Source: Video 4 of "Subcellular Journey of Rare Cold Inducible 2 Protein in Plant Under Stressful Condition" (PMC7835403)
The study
The authors review RCI2 proteins, small hydrophobic proteins with two predicted transmembrane domains whose expression is induced by salt, cold and drought. They discuss what is known of their properties, their place in the cell and their possible functions, and add some live imaging of RCI2 proteins from the oilseed crop camelina (Camelina sativa).

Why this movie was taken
It is one of six movies, each apparently showing one camelina RCI2 protein (CsRCI2A, B, C, E, F or G) transiently expressed in tobacco leaf cells. From the order of that list this is probably CsRCI2E, but no label confirms it. Green is most likely the fluorescent tag (GFP or YFP) fused to the protein; which tag is not stated for this movie. Single panel, 40 frames, 512 by 512 pixels, probably confocal. No stress or drug treatment is mentioned for this movie. Frame interval and scale are not given.

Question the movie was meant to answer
Where in the leaf cells is the tagged protein found, and does its distribution change over time?

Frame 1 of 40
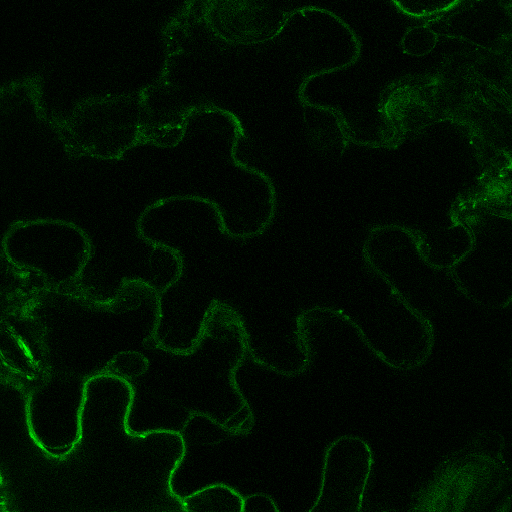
These are leaf epidermal pavement cells of tobacco, interlocked by lobes and each filled by a large central vacuole that presses a thin layer of cytoplasm against the wall. Plasma membrane, cytoplasm and tonoplast therefore lie almost on top of one another at the cell edge. The cells are transiently making a tagged camelina RCI2, probably CsRCI2E, a small protein with two predicted membrane spans. Such a protein should enter the ER and travel through Golgi and endosomes, and actin-myosin streaming normally keeps these compartments moving. The movie asks where the protein settles and whether that pattern shifts, with no stress mentioned.

At the start, the protein outlines the lobed cell edges and leaves the vacuoles dark, which fits plasma membrane. A fine inner line leaves the edge in one lobe, however, and thin strands cross a neighbouring corner, so some protein probably also lies on the tonoplast, in ER or in cytoplasmic strands. Small puncta along the edges could be Golgi or endosomes, and the faint rings could be nuclear envelopes or tonoplast folds; no marker decides. One boundary is much brighter than the rest, as expected from uneven transient expression. The bright slit-like structure is probably a stoma, where wall autofluorescence may contribute.

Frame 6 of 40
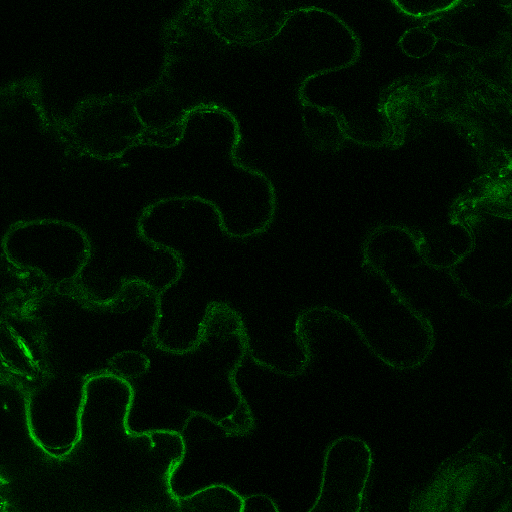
The cells keep the protein-bearing outline still while the cytoplasm inside it rearranges, so the label seems to include a stable fraction, probably plasma membrane, and a mobile one. In the corner crossed by thin strands, two nearly parallel strands converge and become a small network with a bright junction. Along the brightest boundary, a short spur with a bright tip appears and lengthens into the cell over successive frames, while the labelled layer just beyond it thickens. Puncta in a cytoplasm-rich pocket of another cell change position nearly every frame and are fewer by the end.

Myosin moving along actin probably drives this, pulling ER and cytoplasmic strands and carrying small organelles, as is usual in leaf epidermis. The spur could be an ER tubule, a new strand, or a tonoplast fold entering the focal plane. The inner line in the bright lobe persists, so that membrane is less mobile. Nothing suggests net relocation of the protein.

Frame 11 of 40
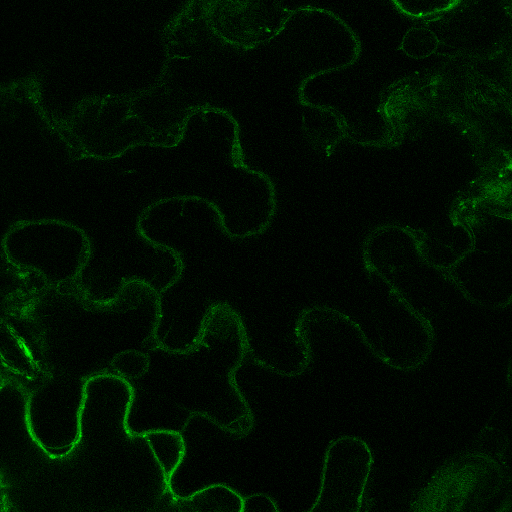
The cell on the vacuole side of the brightest boundary now appears to have a cytoplasmic strand bridging one of its bends. The spur lengthens frame by frame with a thickened tip, stops just short of the far wall at frame 10, and by frame 11 forms a straight, continuous link with a bright, branched junction where it lands. The thickened layer there narrowed over frames 7 to 10, so some of its cytoplasm had already moved on before the strand arrived.

Because the strand crosses the dark vacuole, it is probably a transvacuolar strand: cytoplasm sleeved in tonoplast, typically held by actin bundles. That makes a bare ER tubule unlikely, although ER could run inside. The protein may therefore sit on tonoplast, ER or both. The apparent tip growth could also be an existing strand tilting into the focal plane.

Elsewhere, a labelled thickening slides along a neighbouring boundary from a bend and becomes a swelling at the next neck by frame 11, as a mass of streaming cytoplasm would. The corner network keeps rearranging while its junction dims. The cell outlines and inner line persist, so remodelling is local.

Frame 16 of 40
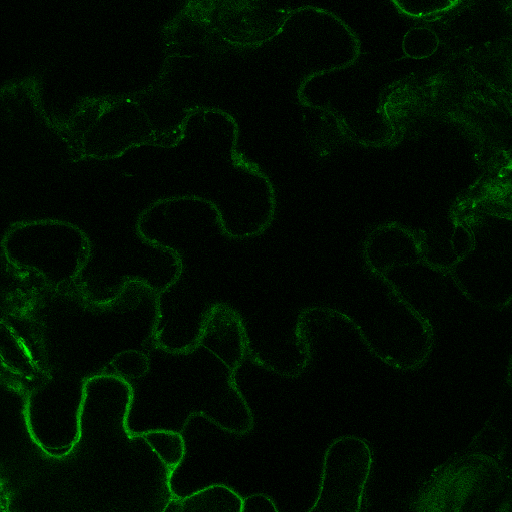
The cytoplasm keeps rerouting its strands while the protein-bearing cell outlines hold. In the cell with the corner network, a spur on one wall lengthens into a thin, straight strand across the mouth of a lobe, reaching the opposite side around frames 13 to 14 and persisting. Meanwhile the corner network shrinks to a small loop and is gone by about frame 15. Actin bundles may be redistributing cytoplasm within this cell, though vertical movement through the focal plane could mimic both gain and loss.

At the landing site of the bridge beside the brightest boundary, a second strand runs on across the vacuole from frame 12, so the two first meet the wall in an X. The attachments then separate: the bridge's far end slides along the wall, leaving a shorter strand and a small triangular junction, while the second strand shifts the other way. Zippering of a strand onto the wall layer, which would reduce its membrane area, could explain the slide. A bright punctum on the bridge at frame 16 may be a Golgi body or endosome in transit.

The labelled swelling at the neck creeps slowly and changes shape, supporting a drifting mass of cytoplasm. The protein's overall distribution has not shifted.

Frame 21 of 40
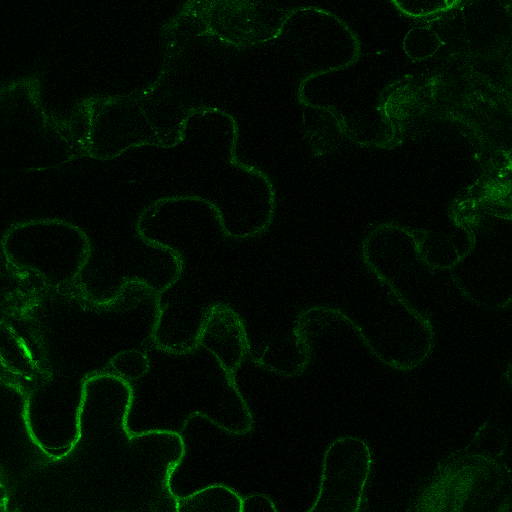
The cells keep dismantling and building cytoplasmic strands while the labelled outlines hold. The bridge beside the brightest boundary comes apart: intact at frame 17, it is a short spur with a bright tip on the wall where it first grew at frame 18, joined to the far wall only by a faint thread, and both are gone by frame 19. Its punctum moves back toward that starting wall over frames 16 to 18, so part of the content probably withdrew there. The thickened layer at the landing site was present before the loss and gains little from it, so it gives no clear sign that the strand emptied into it; sinking out of focus also remains possible. The second strand from this site swings round and persists at the next corner.

In the cytoplasm-rich pocket, puncta gather into a file along one side, while a spur at its corner lengthens from about frame 17 into a long, thin strand by frame 21. Puncta near its base at frames 19 to 20 suggest organelles moving along actin tracks.

The strand across the lobe mouth bows, then meets the wall at a drawn-out Y junction, as zippering would produce. The swelling at the neck thins out, consistent with cytoplasm moving on. Again, the protein's overall distribution is unchanged.

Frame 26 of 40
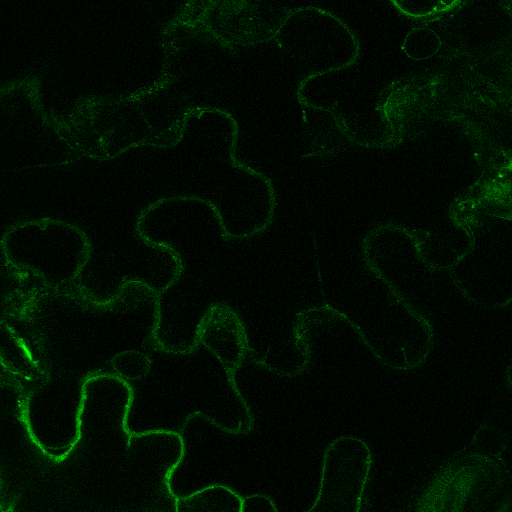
The cells keep extending and withdrawing cytoplasmic strands, now at several sites at once, while the protein-bearing outlines hold. On the vacuole side of the brightest boundary, the thickened layer where the bridge had landed flattens along the wall and loses signal by frame 26, as if its cytoplasm is being redistributed. A new spur grows from a nearby corner over frames 24 to 26, so this cell can start another strand soon after losing one.

The strand across the lobe mouth loses its upper attachment around frames 22 to 24, leaving a stub, then spans the gap again by frame 25. Regrowth along a surviving actin bundle would explain this, but so would dipping below the focal plane. The long, faint strand that suddenly meets the central wall at frame 26 probably swung into focus. In one lobe, a bright spot at frames 24 to 25 gives way to a short spur, perhaps a strand first seen end-on.

In the cytoplasm-rich pocket, the file of puncta disperses, consistent with mobile organelles. The protein shows no net relocation.

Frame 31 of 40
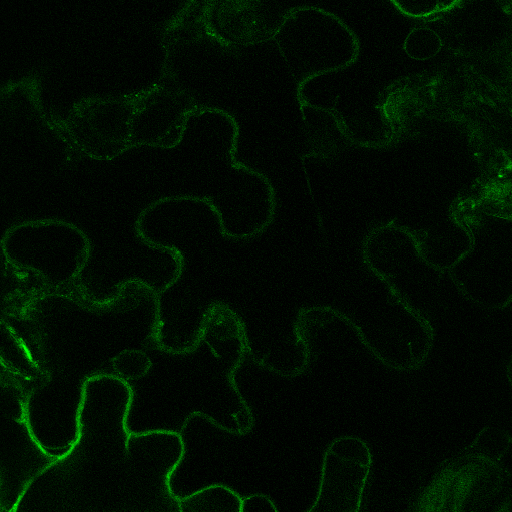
The cells continue to exchange one set of cytoplasmic strands for another, and the largest changes are in the cell with the brightest boundary. A thick, strongly labelled strand now runs from the base of the bright lobe across the vacuole. Only diffuse signal lay there before; the strand emerges around frames 29 to 30 and is sharp by frame 31. Because haze preceded it along much of its length, an existing strand probably rose into focus, though fresh assembly along actin is possible. On that lobe's outer flank, next to the stoma, a granular labelled mass swells from the wall layer, is largest at frames 28 to 29, then shrinks to a short spur by frame 31. It is probably cytoplasm with packed organelles passing this stretch of wall. The short spur farther along this boundary persists without spanning the vacuole.

The strand across the neighbouring lobe mouth carries a bright punctum at frame 30, then breaks contact by frame 31, leaving a short free piece. The faint central strand also loses its lower wall contact after frame 28, while another lobe gains a thin crossbar.

In the cytoplasm-rich pocket, puncta line up along partitions around dark spaces, consistent with organelles in cytoplasm between vacuolar lobes. The cell outlines persist, so the protein shows no net relocation.

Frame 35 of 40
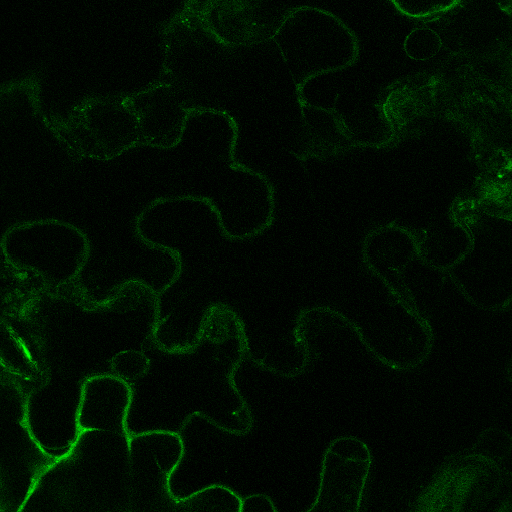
The cell with the brightest boundary is rebuilding its strand network. The wall-side layer on one flank of its lobe neck bulges at frames 33 to 34, then by frame 35 tapers from a triangular base into a thin strand reaching toward the opposite wall. Meanwhile the persistent spur gains a faint extension, another thin strand appears near the next bend, and the thick strand at the lobe base broadens. The taper suggests a strand under tension, probably pulled along actin from cytoplasm gathered at the bulge. Several arriving together could also mean this cell's strands moved into focus, though neighbouring outlines look unchanged.

Losses continue elsewhere: the free piece at the neighbouring lobe mouth fades, the faint central strand's lower part vanishes by frame 35, and the small loop near the lobe tip shrinks to a punctum. A short spur grows at the nearby neck by frames 34 to 35. The cell outlines and the inner line in the bright lobe persist, so the protein still shows no net relocation.

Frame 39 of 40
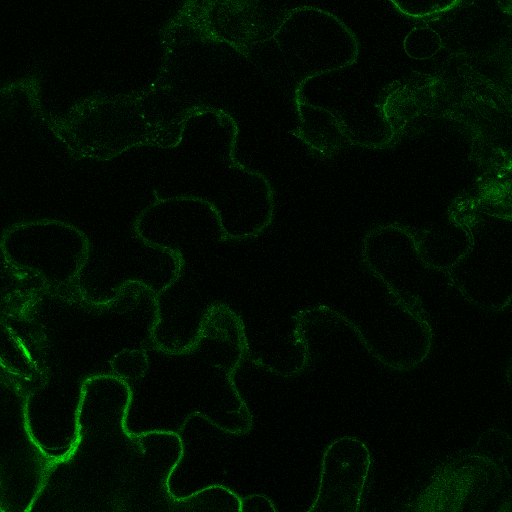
The cell with the brightest boundary completes a bridge across its lobe neck and then loses it. The tapered strand reaches the opposite wall by frame 36 and holds, slightly bowed, at frame 37. By frame 38 only a tilted spur with a bright tip remains on the original flank, and by frame 39 it is gone, with the labelled layer on that flank thicker just below. The first bridge also ended as a bright-tipped spur on the wall where it grew, which fits detachment and retraction toward the starting wall, although sinking from focus is not excluded. The thickening is weaker evidence, because label was already building up at this lobe base before the bridge formed. The thick strand from that base dims over the same frames. The junction on the other flank briefly sends out a diagonal strand, then shrinks to a blunt spur.

Elsewhere, a lobe's crossbar draws down to a bright node at frame 38 and loses both arms by frame 39, leaving a small isolated cluster, while a new spur grows from a central lobe. These local turnovers probably reflect actin remodelling. The outlines and inner line persist: the protein has a stable peripheral pool, probably plasma membrane, plus a mobile internal pool, without net relocation.

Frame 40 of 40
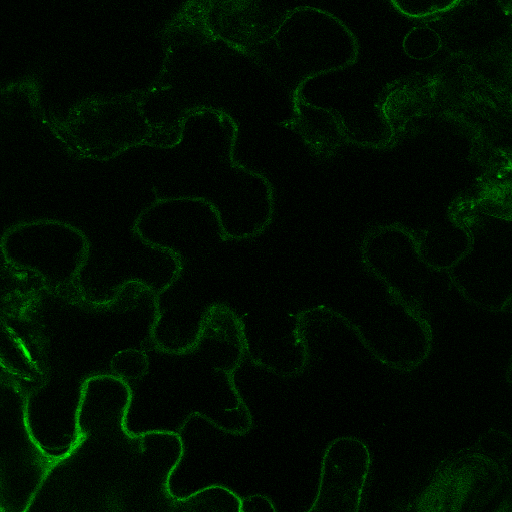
The cell with the brightest boundary gathers cytoplasm again where its bridge has just retracted. The thickened layer on that flank of the lobe neck now juts toward the vacuole as a blunt triangle, much like the bulge that preceded the tapered strand. The cell may be starting another strand from the same actin anchorage, but no strand has yet formed. On the other flank, the spur persists but swings to a new angle, so its base stays anchored while its free end moves.

The ring beside this lobe's tip keeps the closed, slightly oval outline it has had since the start, still with puncta on its rim. The other ring is similar in size, and thin strands radiated from it in earlier frames, as strands radiate from the nuclear region in tobacco suspension cells (PMC1190192). Two nuclear envelopes, continuous with ER, are therefore the likelier reading, though no DNA marker confirms it and tonoplast remains possible.

Puncta in the cytoplasm-rich pocket change position again, while the outlines and inner line hold. The protein thus ends distributed as it began: mainly peripheral, probably plasma membrane, with a mobile internal pool whose membrane identity needs markers.

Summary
Tobacco epidermal cells hold a thin layer of cytoplasm between plasma membrane and a large vacuole, and thread cytoplasmic strands across that vacuole. Actin and myosin probably move the strands and their organelles: in tobacco suspension cells, actin stabilizes such strands and myosin rearranges them (reviewed in PMC1190192). The tagged RCI2 marks lobed cell edges, strands, puncta and two rings throughout.

The outlines hold for all 40 frames while the strands turn over. Beside the brightest boundary, a spur appears at frame 2, lengthens, bridges a bend by frame 11, slides along the wall by frame 16, and is gone by frame 19. A neighbouring cell loses its corner network by about frame 15 and spans a lobe mouth from frames 13 to 14, with a gap around frames 22 to 24, until contact breaks at frame 31. A granular mass swells and shrinks beside the bright lobe over frames 26 to 31. A thick strand appears at frames 29 to 31 and persists, dimming from about frame 36. A second bridge completes at frame 36, is lost by frame 39, and its anchorage bulges again at frame 40. Some gains and losses could be movement through focus.

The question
The movie answers where only partly. The protein lies mainly at the cell periphery and is excluded from vacuole interiors (frames 1 to 40). It also occupies strands, puncta and rings, clearest in frames 11, 26 and 35. Plasma membrane is plausible at the edge, and is where most RCI2 relatives went in onion cells (PMC6288971), but cortical ER, cytoplasm and tonoplast are too close to separate without markers. Strands crossing vacuoles show an internal pool, probably in tonoplast, ER or both. Soluble tag is possible, but if the rings are nuclei, their nearly dark interiors argue against much of it. The paper's other five movies also show labelled outlines with some strands or spurs, so strands alone do not set this protein apart.

Over time the answer is clearer: strands and puncta rearrange, but frames 1 and 40 show no net relocation; the cell outlines hold about a third of the total signal at both ends. Label does build up locally at the bright lobe's base after about frame 20. Without a frame interval, no rates can be given.

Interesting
1. Some strands look nearly as bright as the cell edge (frames 11 and 35); the first bridge reaches roughly 70 to 100 percent of the neighbouring edge's peak. Plasma membrane does not line transvacuolar strands, so much of the edge signal may be internal. Moderate confidence. Plasmolysis, plus co-expressed plasma membrane, tonoplast and ER markers and free GFP, would test this.

2. One cell twice builds a bridge and loses it, each time ending as a bright-tipped spur on the wall where the bridge grew; the second site bulges again by frame 40. Certain wall sites may be lasting actin anchorages, with strands withdrawing to where they began. Thickened cytoplasm near the attachments was present before each loss, so it does not show where the contents went. Low to moderate confidence, from two events in one plane. Timed z-stacks with an actin reporter, with and without latrunculin B, would show whether strands detach and whether they reuse sites.

3. Two closed rings of similar size persist in place, both with puncta riding the rim, and strands radiate from one (for example frames 5 to 11). They are probably nuclear envelopes, suggesting an ER pool in transit or accumulated by overexpression; tonoplast folds or bulbs are less likely, since bulbs are highly mobile and brighter than the tonoplast around them (PMC4411111). Moderate confidence. A DNA stain, an ER marker and a weaker promoter would distinguish these.

